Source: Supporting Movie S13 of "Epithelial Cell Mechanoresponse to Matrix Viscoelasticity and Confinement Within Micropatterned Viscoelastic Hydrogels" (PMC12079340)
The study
The authors grow single human breast epithelial cells (MCF-10A) on fibronectin-coated polyacrylamide hydrogels that are soft (about 0.3 kPa) or stiff (about 3 kPa), and either elastic or viscoelastic, and test how these properties, and confinement to narrow fibronectin lines, affect the cells.

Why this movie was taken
It is one of a set showing adhesions live on each of the four gels. A single MCF-10A cell on a soft elastic gel with no line pattern expresses talin-GFP (delivered by BacMam), which marks focal adhesions. One panel, single channel, shown in inverted grey: darker means more talin-GFP. Images every 15 s for 30 min (clock in mm:ss); 100x objective. Scale bar 10 µm. The gel type comes from the movie's number in the supplement; it is not printed in the frames.

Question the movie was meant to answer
Where is talin-GFP in the cell, does its pattern change over 30 min, and does the cell change shape or position?

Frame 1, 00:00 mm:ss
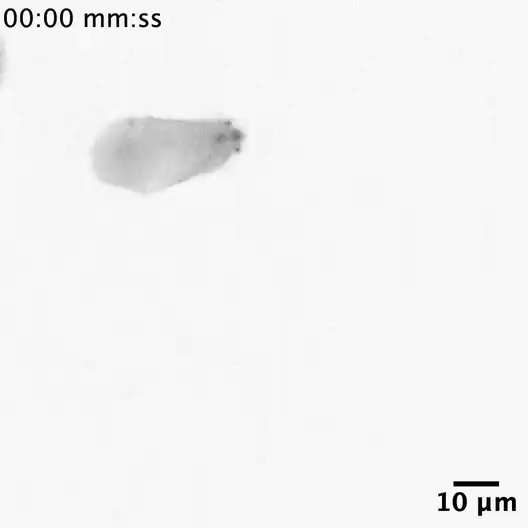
A single MCF-10A breast epithelial cell grips fibronectin on a soft elastic gel through integrins, and talin is the link that makes this grip mechanical: its head activates integrin and its rod binds actin. In other work, actomyosin tension unfolds the talin rod, exposes vinculin-binding sites and lets small nascent contacts mature into elongated focal adhesions. A gel of about 0.3 kPa yields easily, so force on each link should build slowly and adhesions would be expected to stay small or short-lived; being elastic, the gel should also spring back rather than relax. The movie asks where talin gathers under these conditions, and whether its pattern or the cell's shape and position changes over 30 min.

At the start the cell is poorly spread and already asymmetric, about 34 µm long and 17 µm wide, tapering from a broad, rounded end to a narrow one. Most talin-GFP is diffuse, probably a cytosolic pool seen through a thick cell body. Talin is concentrated in a few compact spots at the narrow tip, with only faint specks along the sides, so adhesion seems to be focused at one pole. The straight sides suggest cortical tension. One frame cannot tell whether that tip is a leading edge or a retracting tail.

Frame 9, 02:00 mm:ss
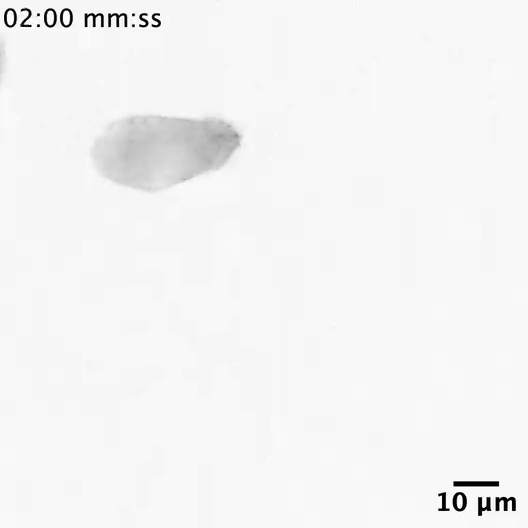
The cell is dismantling its talin clusters at the narrow pole, from the edge inwards and without letting go there. The lowest of the compact spots is lost within the first 45 s and the small one on the upper shoulder has mostly faded by 02:00. The cluster at the very tip keeps roughly two-thirds of its contrast and the one about 4 µm behind it about half, joined to the tip by faint streaks. Diffuse talin-GFP dims by only about 15%, so general bleaching cannot explain the loss of the marginal spots; a small focus shift could contribute. Talin is probably returning to the cytosolic pool as its links to integrin and actin break, in line with the short-lived adhesions expected on a gel this compliant.

The tip draws back by less than 1 µm while its flanks round out into a blunter pole, and the broad end stays put. Lost anchorage would let cortical tension round the pole this way, although weak local protrusion could also widen it. The cell has not translocated, so the tip still cannot be called front or rear. Two small spots show up from about 01:15, one on the pole's lower flank and one at the corner of the broad end, but both fade by 02:00 and neither matches the clusters being lost.

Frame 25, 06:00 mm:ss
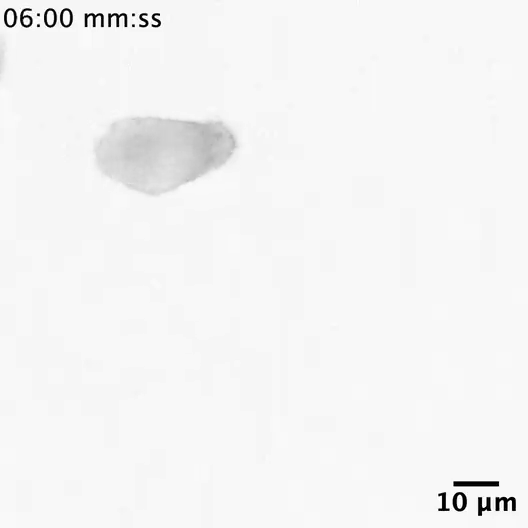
The cell loosens the cluster at its very tip but keeps talin-rich contacts further back in the narrow pole. By 02:45 the converging streaks have gone, the tip cluster has shrunk to a row of fine specks along the rounded margin, and the tip has recoiled by about 1 µm since the start. It then stays put, suggesting tension was released quickly and the remaining attachments, or a lower pulling force, now balance it. The inner cluster fades to a diffuse patch but does not vanish, and from 03:00 a small spot stands out on the pole's lower flank. Both hold their place while the tip draws back, as contacts bound to the gel would, so they are probably weak adhesions. None elongates.

From about 04:00 the broad end also creeps inward, by a little over 0.5 µm, shortening the cell to about 31.5 µm while its lower flank bulges slightly. Both ends moving in fits slow actomyosin contraction around weak anchorage, not migration. A faint frill under 1 µm high stands on the pole's upper shoulder by 04:00, perhaps a small ruffle. The front of the pole turns paler than the band behind it, probably because it has thinned or cytoplasm has drawn back. General dimming is modest and may be bleaching.

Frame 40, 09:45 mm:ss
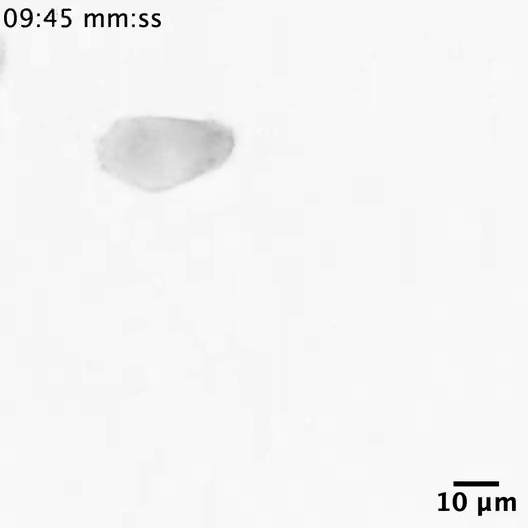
The cell lets its narrow pole slip, pushes it back out and cannot hold the gain. The tip first draws in by about 0.7 µm to 06:45. Diffuse talin-GFP then gathers behind it into a dense, smooth patch by 07:15, and the tip moves out by just over 1 µm to 08:00 as this disperses and the pale pole fills in. Contraction probably squeezed cytoplasm into the pole, thickening it and then pushing it outward. So quick and smooth a patch does not look like adhesion assembly, though a ruffle above the gel could also produce it. The whole cell also dims by about 15% between 07:30 and 08:00 while specks at both ends sharpen, so the focal plane probably moved closer to the gel and may exaggerate both the clearing and the advance.

The talin spot on the pole's lower flank and the patch behind the tip are still in their earlier places after 08:00, so these contacts outlasted the surge. Spots along the broad end look new but may simply be better focused. None elongates. The frill on the upper shoulder persists to about 09:30. By 09:45 the tip has slipped back by 1 µm and the broad end and lower flank have drawn in slightly, leaving the cell about 31 µm long, weakly anchored at both ends and not migrating.

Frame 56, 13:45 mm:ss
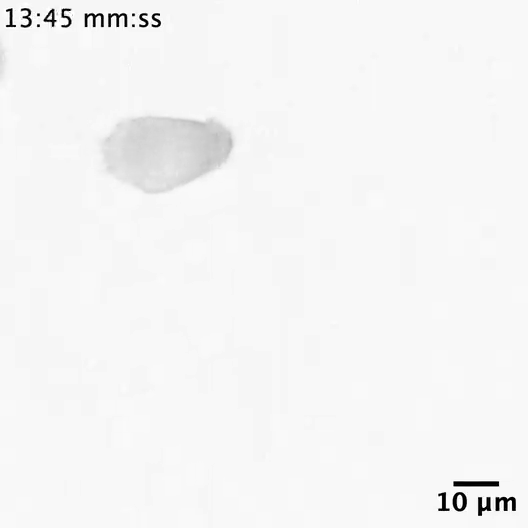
The cell keeps shortening, now mainly by drawing in its broad end, while its last talin-rich contacts fade without maturing. The narrow tip slips about 0.5 µm by 10:30 and then holds; the broad end creeps inward by about 1 µm, leaving the cell about 29.5 µm long. A talin spot at the corner of the broad end travels inward with the margin and is still there at 13:15, so it is either sliding or sitting on gel that is itself being pulled. Slow actomyosin pulling against weak attachments fits this better than migration. The broad margin becomes ragged, with faint short spikes that may be retraction fibres still tethered to fibronectin.

The spot on the lower flank of the narrow pole and the patch behind the tip both hold through about 12:15, then lose much of their contrast by 13:15. The lower-flank spot has been recognisable since about 03:00, some 9 min, long enough for a real contact, yet it never elongated. They fade together, so contraction may have loosened both, or focus or cytoplasm may have shifted. At 13:15 a small bump appears on the upper shoulder of this pole, where the earlier frill stood until about 09:30; it may be a bleb or ruffle and contains no distinct talin cluster.

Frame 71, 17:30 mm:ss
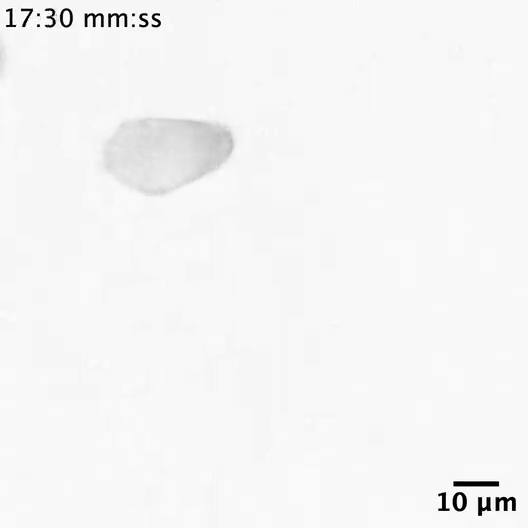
The cell has largely stopped shortening and now holds its length at about 29.5 µm, suggesting that contraction and its remaining weak attachments are close to balance. The tip stays within about 0.3 µm of its earlier position, and the broad end barely moves. The lower flank bulges outward by roughly 0.5 µm while the opposite side draws in slightly less, a small sideways shift or redistribution of cell volume rather than migration.

The bump on the narrow pole's upper shoulder is tallest, at just under 1 µm, until about 14:30, then shrinks and is absorbed by about 16:00. Its lifetime of roughly two and a half minutes fits a bleb or a ruffle, and no talin cluster forms where it was, so it founded no lasting adhesion. The spikes on the broad margin are still visible at about 16:45 and then become less distinct.

Diffuse talin-GFP fades and turns finely mottled in the broad half but stays denser in the narrow pole, probably because cell thickness or cytoplasm is unevenly distributed; a focus shift could contribute. The mottling alone does not show new adhesions, and what was left of the patches in the narrow pole has almost merged with the background.

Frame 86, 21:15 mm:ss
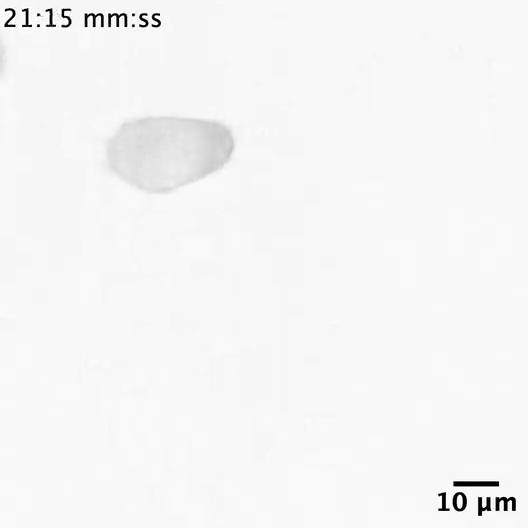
The cell is close to a mechanical standstill at its narrow pole but gives way once more at the broad end. The tip holds its place, while the broad margin draws in by up to 1 µm, most of it between about 18:00 and 19:00, and then stops, leaving the cell roughly 29 µm long. The margin loses its spikes over the same minute, which would fit the release of a few last tethers under steady cortical tension.

Both long sides also move about 0.3–0.6 µm the same way, undoing most of the earlier sideways shift. At 20:15 the whole outline jumps sideways by over 0.5 µm in one step and returns within 45 s, too uniform for a cell response, so sample or stage movement probably accounts for some of this sideways motion.

Talin-GFP remains mostly diffuse and is still denser in the narrow pole, with a clearer step to the paler cell middle. That step is smooth and broad, so it probably reflects cell thickness or packed cytoplasm rather than adhesion assembly. A few faint specks on the pole's lower flank are visible late in the interval; they may be small contacts, but none elongates. The pole therefore keeps its position without rebuilding compact talin clusters.

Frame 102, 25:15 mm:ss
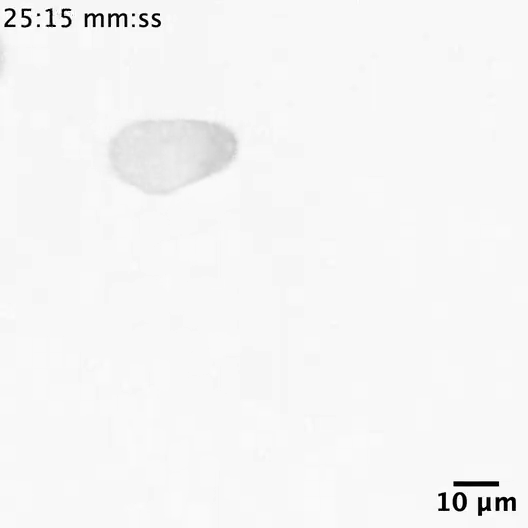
The cell keeps its length at about 29 µm while its whole outline shifts slightly toward the narrow pole. The broad end draws in by about 0.9 µm and the tip edges out by about 0.7 µm. Roughly half of each happens in a single step at 22:15, and both long sides also shift the same way by about 0.5 µm, so sample or stage movement probably explains much of it. The rest is slower: from 24:00 the tip creeps out by about 0.4 µm while the broad end is nearly still. Contraction could be pushing a little cytoplasm into the pole, but this is too little to call migration.

The broad end loses its angular shoulder and rounds, as expected where cortical tension outweighs adhesion. Small pale spots that exclude talin-GFP become clearer, one in the tip by about 22:30 and others near the broad margin by 25:15; they may be vesicles or vacuoles. Talin-GFP stays densest in the narrow pole, with a slightly darker patch on its lower flank at the end, too diffuse to call an adhesion.

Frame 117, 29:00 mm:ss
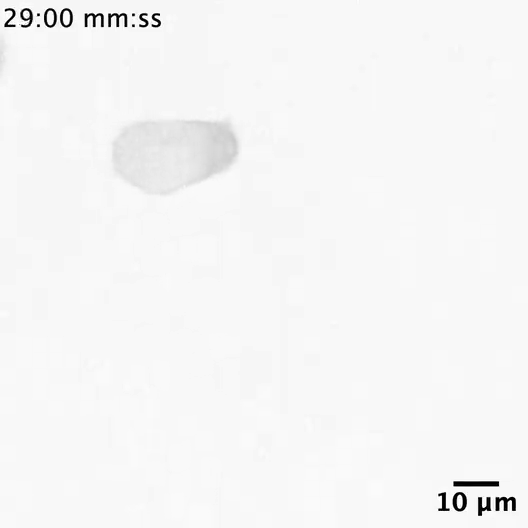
The cell makes another small protrusion at its narrow pole while still tightening from the broad end. A pointed bump about 0.6 µm high appears on the pole's upper shoulder at 28:15 and is still there at 29:00. It lies about 3 µm closer to the tip than the bump of 13:15 to 16:00, so it is not simply the same patch of cortex giving way again. It could be a bleb or a small actin-driven ruffle; the pointed outline slightly favours a ruffle. It contains no distinct talin cluster, so nothing shows that it has gripped the gel.

The broad end draws in by a little under 1 µm and its margin flattens, while the tip hardly moves, leaving the cell about 28.5 µm long. With the tip and lower flank nearly still, this looks like contraction rather than stage drift. Talin-GFP stays diffuse and densest in the narrow pole, and the darker lower-flank patch does not sharpen into an adhesion. After 29 min the cell has shortened by 5–6 µm without migrating or rebuilding its initial talin clusters.

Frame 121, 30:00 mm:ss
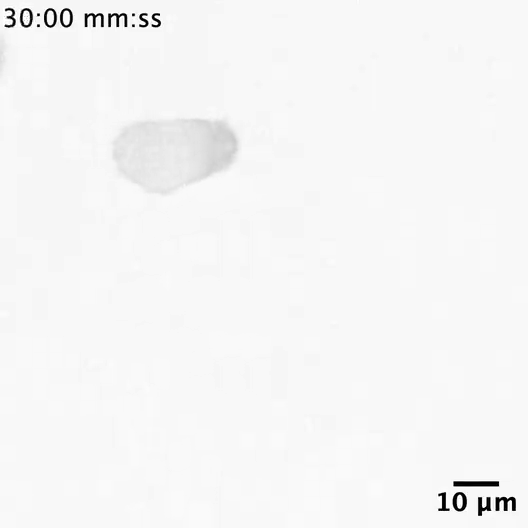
The cell ends the movie almost still, with its latest protrusion still standing but not gaining a grip. The bump on the narrow pole's upper shoulder stays about 0.7 µm high until 29:45 and is only slightly lower at 30:00, while a paler cleft opens behind its base from 29:15, perhaps a fold in the surface. No distinct talin cluster forms in it, so there is no sign that it founded an adhesion, whether it is a bleb or a ruffle. Both ends hold their positions within about 0.3 µm, and the cell stays about 28.5 µm long. The broad margin looks slightly rougher, too small a change to interpret.

Talin-GFP remains diffuse and densest in the narrow pole, with a smooth step to the paler middle. Over 30 min, the cell lost the talin clusters at its edge early and the weaker patches behind them later, shortened by 5–6 µm and did not migrate. Its diffuse signal fell by more than half, probably through bleaching and focus, so small late adhesions could be missed. The sequence fits weak, short-lived adhesion on a compliant gel, but one cell cannot show that softness was the cause.

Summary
Talin couples fibronectin-bound integrins to contractile actin, so adhesion strength and cortical tension together set the cell's shape. In the molecular clutch model, a soft matrix loads each integrin bond slowly, so the bond tends to fail before talin unfolds and recruits vinculin [PMC11950791]; adhesions on a gel of about 0.3 kPa should stay small or short-lived. This MCF-10A cell starts about 34 µm long, with compact talin clusters at its narrow pole. The clusters at the edge disperse by about 02:45 as the tip recoils by about 1 µm and the pole becomes blunter. A weaker patch behind the tip and a spot on the lower flank, recognisable from about 03:00, keep their places until about 12:15, then fade without elongating. From about 04:00 the broad end creeps inward, probably under actomyosin contraction. The narrow pole makes small reversible movements: a slip and re-advance between 06:15 and 08:00, a frill and then a bump on its upper shoulder, and another bump from 28:15. Shortening nearly pauses from 13:45 to 17:30, then resumes. By 30:00 the cell is about 28.5 µm long but still about 17 µm wide, with diffuse talin densest in the narrow pole.

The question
Talin-GFP is mostly diffuse, with compact clusters only at the narrow pole (00:00). Its pattern changes: the edge clusters reduce to fine specks by 02:45, two weak patches in the pole last to about 12:15, and from 17:30 the signal is diffuse and densest in that pole. The cell shortens by 5–6 µm, mainly from its broad end. Its midpoint shifts by only about 2 µm as a result, so it does not clearly migrate. The movie answers shape and position clearly, best by comparing 00:00 with 30:00. It answers talin location partly, because thickness, focus and a fall of more than half in the diffuse signal could hide small adhesions. In companion movies, a cell on the soft viscoelastic gel (S14) and one on the stiff elastic gel (S15) keep talin-rich edges for the full 30 min, and the S14 cell moves by over 10 µm. With one cell per gel, this contrast cannot show that softness or elasticity caused the difference.

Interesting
First, the pole that lost its edge clusters retracts only about 1 µm overall, against 4–5 µm at the broad end. The talin patches that stayed in place behind the tip may have held it, or contraction may be stronger at the broad end. The tip still held after those patches faded, so contacts too small to resolve may matter too. The asymmetry is clear, its cause uncertain. Traction microscopy with TIRF imaging of talin and paxillin could test this.

Second, cluster loss starts as soon as imaging does. It could be normal turnover or a response to light or handling. Cells filmed at the same interval on other gels keep their talin-rich edges, so imaging alone need not remove them, but this cell dims much more than the S14 cell and may have received more light. In PC3 cells, blue light reduced motility at high intensity and raised it at lower intensity [PMC8718804]. I am confident of the loss but not its trigger. Varying light intensity, and recording a dim baseline first, would separate these.

Third, the pole's upper shoulder protrudes repeatedly. A faint frill (about 04:00–09:30) and a bump (13:15–16:00) share one site; the bump of 28:15 arises about 3 µm closer to the tip, near where an original talin spot was lost. Losing adhesion may leave cortex that blebs, or a region that favours ruffling. With so few events, confidence is low. Imaging F-actin and a membrane marker, with Arp2/3 or myosin inhibition, would distinguish bleb from ruffle; more cells would test the link to lost adhesions.

